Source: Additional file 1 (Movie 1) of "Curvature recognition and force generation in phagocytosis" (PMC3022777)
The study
The authors film living Dictyostelium discoideum phagocytes, overlaid with a thin agarose layer, meeting live budding yeast. The yeast are a Saccharomyces cerevisiae mutant (TH2-1B) arrested in budding, so each particle has two convex lobes (mother cell and bud) joined by a concave neck. The authors ask how a phagocyte deals with a particle of complex shape, following different fluorescently tagged proteins and lipid probes.

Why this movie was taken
It is the basic recording of the actin label during encounters with two budded yeast. The cell expresses LimEΔ-GFP, which labels filamentous actin (green), overlaid on greyscale brightfield images that show the yeast. This cell happened to lack vacuolin B, which the authors call irrelevant here. Single panel, confocal, about 4 s between frames, 266 frames (roughly 17 to 18 min if every frame is kept); no printed clock. Scale bar 10 µm. White arrows in the first frame point at yeast on the left and right; the caption does not explain them.

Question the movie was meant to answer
Where is filamentous actin found in the phagocyte while it interacts with two-lobed particles, how does this change over time, and what becomes of each particle?

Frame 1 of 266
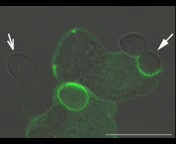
Dictyostelium amoebae feed by phagocytosis: surface receptors bind a particle, Arp2/3-driven actin polymerisation pushes the membrane along it as a cup, and closure of the rim creates a phagosome that normally sheds its actin before digestion. LimEΔ-GFP binds filamentous actin, so its signal reports where that network is assembled, over a dim cytosolic pool of unbound probe. A budded yeast tests this machinery because the cup must follow a convex lobe, then a concave neck, then a second lobe. The experiment asks whether it passes the neck, stalls or closes there.

Here the central amoeba is already engulfing the right-hand yeast. Filamentous actin lines roughly half of one lobe, from the neck round to a rim projecting along the far side, while the other lobe touches the cell without comparable enrichment. Actin is therefore assembled locally, not wherever cell meets yeast. Elsewhere the cell has a thin cortex with patches along the free edge opposite the cup; a single frame cannot say whether that edge is protruding or retracting. The left-hand yeast, mother and smaller bud, is still free and unlabelled. Below, what looks like a second amoeba has a complete actin ring around a rounded body, probably a yeast lobe just taken in, though one optical section cannot show that the cup is sealed.

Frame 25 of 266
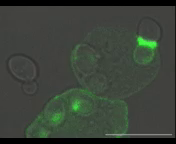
The amoeba has enclosed the first lobe of the right-hand yeast and now concentrates its actin at the neck. The two cup edges reached the neck within about 50 s, flanking it as unequal patches, as an uneven collar would look in section. Over the next 50 s these grew into a thick, continuous band, while filamentous actin around the swallowed lobe thinned. The cup base is thus disassembling its network while the rim keeps building one, perhaps fed by recycled subunits. The rim has made little progress onto the outer lobe, which remains bare. This band could be squeezing the neck, attempting closure, or gathering force to pass it; its persistence alone cannot decide.

The lower amoeba's actin ring is gone within about 16 s: its actin first gathers into a dense plug at the lobe's outer pole, just under the cortex, and the plug then breaks up and moves inward. That supports recent uptake, since new yeast phagosomes can be driven inward by an actin tail as they shed their coat (PMC2796722), though a focus shift may contribute. Actin foci appear at its yeast-containing bodies from about 36 s, possibly renewed assembly on phagosomes. The central cell also holds a two-lobed body, probably an earlier meal, with little actin around it. The left-hand yeast remains untouched.

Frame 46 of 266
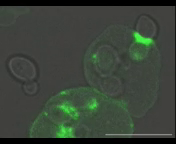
The amoeba is holding its cup at the yeast neck, neither completing uptake nor letting go. For roughly 84 s filamentous actin has stayed concentrated there while the outer lobe remains bare. Since actin networks in such cups normally turn over within seconds, this collar is probably being continually rebuilt. It spans the neck in section although actin cannot cross the yeast wall, so the signal likely includes collar above or below it. By the end the collar curves up one flank of the outer lobe's base, a possible first advance, though the yeast has also tilted. Weakly labelled protrusions extend beside the outer lobe and withdraw without wrapping it, so motility continues while the cup stalls. Filamentous actin also brightens at the base of the swallowed lobe, too recently to call a reassembly.

The lower amoeba's actin foci persist, shift and enlarge around its yeast-containing bodies, which favours sustained or renewed assembly over leftover cup actin. The left-hand yeast is still untouched.

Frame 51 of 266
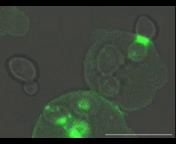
The amoeba fails to hold the advance onto the outer lobe and draws its actin back to the neck. Over about 20 s the arm that had curved up the lobe's flank disappears and the collar becomes a shorter, compact block, so the "possible first advance" was transient. The rim still tests the second lobe without sustaining a cup there; tightening around the neck would look similar, but no narrowing of the yeast is visible. The patch on the swallowed lobe dims and shifts, arguing against a lasting reassembly.

Around the earlier meal, filamentous actin moves from one side of the larger lobe across it and is almost gone by the end, probably a brief burst on the phagosome membrane passing over or under the yeast. Larger foci in the lower amoeba also reshape within seconds, one spreading into a rounded, ring-like patch, which suggests rapid turnover around internalised bodies.

The central cell meanwhile extends weakly labelled bulges away from the yeast, and a third amoeba advances into view. The left-hand yeast remains untouched.

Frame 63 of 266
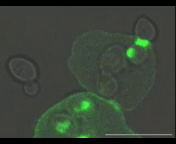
The amoeba is building a second strong actin structure on the lobe it has already swallowed, while the collar at the neck persists. Over about 48 s, the faint patch on this lobe settles on the flank facing the earlier meal and brightens steadily, most clearly in the last 24 s, into a compact mass rivalling the collar. My earlier reading that no lasting reassembly was under way now looks wrong. The cup membrane has probably regained local Arp2/3 activation; whether this actin pushes on the lobe or is a travelling wave is unclear. The collar again sends a short arm up the outer lobe's flank and loses it, so the second lobe stays bare.

The central cell also advances away from its held yeast: small, weakly labelled bulges give way to a broad front nearing the left-hand yeast, without contact yet. The lower amoeba's foci keep reshaping around its internalised bodies, while the third amoeba has withdrawn from view.

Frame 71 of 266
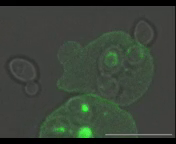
The amoeba dismantles the actin collar that has held the yeast neck for minutes, without having covered the second lobe. The collar thins over about 12 s, then collapses within roughly another 12 s, leaving faint patches around the swallowed lobe. The mass on that lobe's flank shrinks and is almost gone too, so it was a transient burst. Bleaching is unlikely, since the lower amoeba's foci stay bright. Assembly signals at the cup have probably switched off, allowing rapid disassembly. The yeast nevertheless stays half inside, so strong actin enrichment is not needed to hold it for these seconds. Whether this precedes release, a new attempt or closure at the neck is still open.

As the cup loses actin, a ring forms over the larger lobe of the earlier meal, probably another phagosomal burst; freed subunits could feed it. The amoeba also extends two weakly labelled protrusions toward the left-hand yeast, still without contact. In the lower amoeba, one focus compacts while another fades and reforms within seconds.

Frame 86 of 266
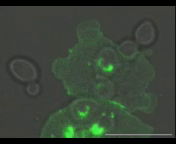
The amoeba lets the right-hand yeast go without engulfing or severing it. After the collar collapsed, filamentous actin flared once more on the swallowed lobe, shrank to a spot, opened into a small ring, then condensed into a crescent at the lobe's inner base. Within about 8 s of that crescent, and some 45 to 50 s after the collar was lost, the cell margin opened and drew back. The lobe now lies in a shallow dent with only thin cortical actin, still joined to its outer partner. This settles the open question as release, so the neck cup was reversible. The basal crescent might have pushed the lobe out, but cortical tension relaxing the opened cup would look similar.

The cell then sends weakly labelled protrusions in several directions, as though freed from its anchored cup; it has not touched the left-hand yeast. On its earlier meal, actin crescents keep shifting around the larger lobe, like those in the lower amoeba, consistent with repeated phagosomal assembly. A broad actin wedge also swells and collapses between the two amoebae, probably a protrusion, though which cell owns it is unclear.

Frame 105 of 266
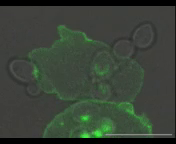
The amoeba has moved from the yeast it released to the left-hand yeast and is starting a new cup there. In the first 35 s or so it puts out and withdraws weakly labelled lobes. One of them reaches the mother lobe at about 36 s and retreats without enriching actin, so brief contact was not enough. A broader front then returns, and within the last 12 s filamentous actin concentrates where the membrane presses the mother lobe near the neck. Receptor engagement there has probably crossed the threshold for local Arp2/3 activation; the rest of the front has only a thin cortex. The right-hand yeast still touches the cell without an actin response, so contact alone does not restart a cup.

On the earlier meal, a crescent on the larger lobe weakens, returns, extends into a ring and fades. A separate cap on the smaller lobe persists for about a minute before dimming. Each lobe's phagosomal membrane thus seems to assemble actin semi-independently. The lower amoeba's internalised bodies keep similarly reshaping crescents and rings.

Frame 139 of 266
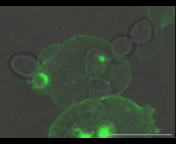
The amoeba abandons its first attempt on the left-hand yeast and engulfs the bud instead. The actin patch on the mother lobe is gone within about 24 s, so my "new cup" there was an abortive assembly. For the next minute or so the cell mostly lies against both lobes with only a thin cortex. Small actin patches then appear along the contact. About 20 s later filamentous actin runs from the neck around the bud's inner face, and within another 24 s it encircles the bud, strongest on the cell-body side. The small, strongly curved bud is probably easier to wrap, though chance engagement could also explain the choice. The mother lobe stays bare, so the neck will be tested again.

Around the earlier meal, actin on the larger lobe reshapes into a single focus, while the smaller lobe has lost its signal. A wedge between the amoebae now clearly continues into the lower cell, favouring that cell as owner of the previous one. A third amoeba reaches the released yeast's outer lobe without marked actin enrichment there.

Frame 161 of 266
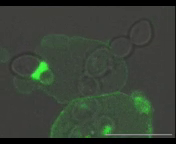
The amoeba carries its cup past the bud's neck onto the mother lobe, then loses that advance and gathers its actin into a collar at the neck. Within about 16 s the strong ring around the bud fades to a thin outline as filamentous actin climbs the mother lobe's inner face. Over the next 28 s or so this arm curves over one shoulder, a longer advance than on the first yeast, with little matching spread on the opposite flank. Within another 16 s it is gone, and for at least 28 s a compact, very bright collar holds the neck. The concave neck thus again favours actin build-up, but the advance shows it is no absolute barrier. An uneven rim may have failed to sustain wrapping; squeezing or attempted closure remains possible.

A weakly labelled bulge extends beside the mother lobe without wrapping it. Actin on the earlier meal flares, then fades, while the lower amoeba forms an actin-rich protrusion at its free edge.

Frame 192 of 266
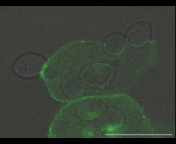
The amoeba holds its cup at the bud's neck for another 84 s or so, then rapidly dismantles the actin collar without covering the mother lobe. Filamentous actin stays dense there while the membrane around the bud keeps only a thin outline, until a bright patch flares at the bud's inner base for about 12 s just as the collar starts to thin. The collar then narrows over about 20 s and collapses within the next 20 s to a thin, patchy strip along the cell margin. As on the first yeast, assembly has probably been switched off at a stalled rim, with a brief burst on the swallowed lobe near the switch. The cortex and cytoplasm brighten as the collar goes, perhaps because probe and subunits are freed, though focus may contribute. The bud still lies faintly outlined inside the margin, with its spacing from the mother unchanged while both lobes could be followed. Nothing yet suggests severing, but release or closure at the neck remains undecided.

Meanwhile the amoeba extends a broad front beside both lobes of the released yeast, with only a thin actin line against the nearer one: renewed contact, but no strong cup. The lower amoeba's edge protrusion disassembles, while its internal foci keep reshaping.

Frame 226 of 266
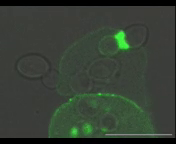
The amoeba turns from the left-hand bud to the near lobe of the yeast it freed earlier, and starts the new cup before it has let the bud go. As the last of the second collar vanishes, the quiet contact on the right-hand yeast becomes a cup: filamentous actin forms a basal crescent within about 4 to 8 s and strengthens steadily. The margin around the bud parts only from about 12 s and draws back by about 28 s, leaving the bud outside and still joined to its mother, so the second collar neither severed it nor closed there. Retraction from the bud therefore did not trigger the new cup, although actin machinery freed by the lost collar might feed it.

Actin nearly encircles the lobe by 44 s, and reaches the neck by about 68 s as actin behind it patchily disassembles. By 92 s a dense, hourglass-shaped collar fills the neck region and persists for at least 44 s. Release is therefore not lasting rejection.

The cell's cortex and cytoplasm dim as the collar brightens, while the lower amoeba stays bright, suggesting that the collar sequesters much of the probe. The outer lobe remains largely bare, so the outcome is open.

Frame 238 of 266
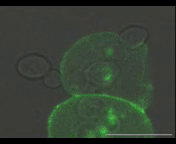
The amoeba probably cuts the right-hand yeast at its neck inside the third collar, without wrapping the outer lobe. For roughly 30 s filamentous actin stays dense between the lobes, and during that time their centres move apart from about 3.8 to 4.2 µm while the outer lobe tilts. No such widening accompanied the first two collars. Lobes drawing apart within a dense collar would follow if constriction had broken or badly weakened the neck and membrane were closing between them, though actin hides the cut and tilting could add to the apparent widening. The collar contracts to a smaller block over about 16 s, then vanishes within about 8 s, so here actin is lost after the lobes begin to part. Cortex and cytoplasm brighten as it goes, supporting the idea that it had sequestered probe.

The outer lobe now rests in a shallow dent of the margin with only thin cortical actin, and cytoplasm seems to lie between it and the swallowed lobe; a bridge outside the section is still possible. Actin then reappears on internal membranes: a patch forms over the earlier meal's larger lobe and sharpens into a focus, and a small spot appears on the swallowed lobe. Freed subunits may feed both. The left-hand bud touches the cell without provoking a new cup, while the lower amoeba's foci fade and reform.

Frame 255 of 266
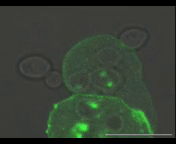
The amoeba keeps the near lobe of the right-hand yeast and leaves the outer one outside, so the third collar most probably severed the yeast and closed the cup at its neck. The margin does not open after this collar collapses. Within about 36 s the outer lobe sits against a nearly straight cortex, and the swallowed lobe lies deeper, with cytoplasm between the two, although one section could miss a remaining bridge. Collar loss alone therefore does not predict release.

Filamentous actin flares and spreads over the swallowed lobe for about 24 s, then is essentially gone by 44 s. This burst may push the new phagosome inward, as actin tails do on other new yeast phagosomes (PMC2796722), or simply be the reassembly seen on older phagosomes; the lobes had already begun to part before it started. On the earlier meal's larger lobe, one focus vanishes and two small foci appear later.

The central cell extends and withdraws a small side protrusion, while the lower amoeba builds a dense actin wedge along its edge. The left-hand bud still provokes no cup.

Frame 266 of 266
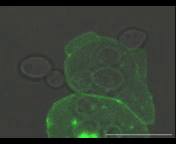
The amoeba keeps the near lobe of the right-hand yeast and resumes moving, with no new cup. For another 44 s or so this lobe stays deep in the cytoplasm, without marked actin, while its former partner rests against thin cortex outside. Severing at the neck therefore remains the best reading, though the cut itself was not seen. The same cell let both yeasts go from earlier neck collars, and the left-hand yeast remains whole.

Within about 8 s a broad bulge swells from the margin between the two yeasts, and another then expands beside the outer lobe. A faint actin arc or speckles remain along the old margin, suggesting blebs, in which pressure detaches membrane from cortex; *Dictyostelium* often blebs under agarose. Many earlier weakly labelled bulges may have been blebs too.

On the earlier meal, the larger lobe's foci fade within about 24 s, and the smaller lobe flashes briefly. The lower amoeba's edge wedge dissolves to thin cortex, while internal foci persist.

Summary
The *Dictyostelium* amoeba extends an actin-lined cup over a convex yeast lobe, then concentrates filamentous actin at the neck while actin around the swallowed lobe thins. From there it can release the particle or probably cut it and close the cup through the neck.

Times assume every frame was kept. The central amoeba enclosed the right-hand yeast's near lobe and held a neck collar from about 1 to 4.6 min. It dismantled this within tens of seconds and released the yeast whole at about 5.3 min. After an abortive actin patch on the left-hand mother lobe (about 7 min), it engulfed the bud by about 9 min. The rim briefly crossed onto the mother and fell back to a neck collar, which was gone by 12.8 min. It began a new cup on the right-hand near lobe before releasing the left-hand yeast whole (about 13.2 min). A third collar formed at about 14 min; the lobes drew apart inside it from about 15.3 min, and it vanished by about 15.7 min. The margin stayed shut, and the outer lobe was left outside.

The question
The movie answers partly. The location and timing of actin are clear: it lines the growing cup on the first lobe (frame 1), gathers at the concave neck (63, 226), and disappears within tens of seconds (71, 192, 238). Collar loss precedes release, whereas in the probable severing the lobes begin to part while actin is still dense. The second lobe is never durably wrapped, although the rim climbs onto it transiently (46, and between 139 and 161). The left-hand yeast was released whole and remains so (266). The right-hand yeast was released once (86), re-engulfed, and probably severed at its neck (238, 255, 266). The cut itself was hidden by the collar; a bridge outside the section is possible. One section of one cell cannot show what the collar does mechanically.

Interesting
1. The same neck met opposite fates. Collar duration did not predict them: the longest (nearly 4 min) ended in release, while a roughly 2 min one probably severed the yeast. Lobe spacing did separate them: it showed no opening in the first two collars but widened from about 3.7 to 4.2 µm in the third before actin was lost. Another recording in this set shows lobes parting in the same way within a persistent collar. Whether force, rim symmetry or prior damage to the neck decides is unknown. Low confidence, with three collars; test with fast 3D imaging and myosin-I or myosin-II mutants.

2. Internal phagosomes repeatedly assembled actin patches, crescents and rings, and neighbouring lobes of the earlier meal did so semi-independently. Bursts might move or remodel phagosomes, or accompany their maturation: in *Dictyostelium*, WASH-driven actin acts first in early retrieval of surface proteins, then after 40 to 60 min of digestion (PMC5900056). The missing vacuolin B, a marker of a late actin-coated compartment, might also matter here. Recurrence is well supported, function unknown; test by co-imaging Arp2/3, WASH and pH reporters, with Arp2/3 inhibition and vacuolin B-positive cells.

3. The central cell's cytoplasm was dim while each of the three collars was dense and brightened after each loss, by roughly half or more, without matching changes in the lower amoeba. The collar probably captures much of the probe and perhaps competes for actin. Moderate confidence for probe, low for actin, since focus may contribute. Test by measuring whole-cell fluorescence in 3D with a second actin label and a volume marker.

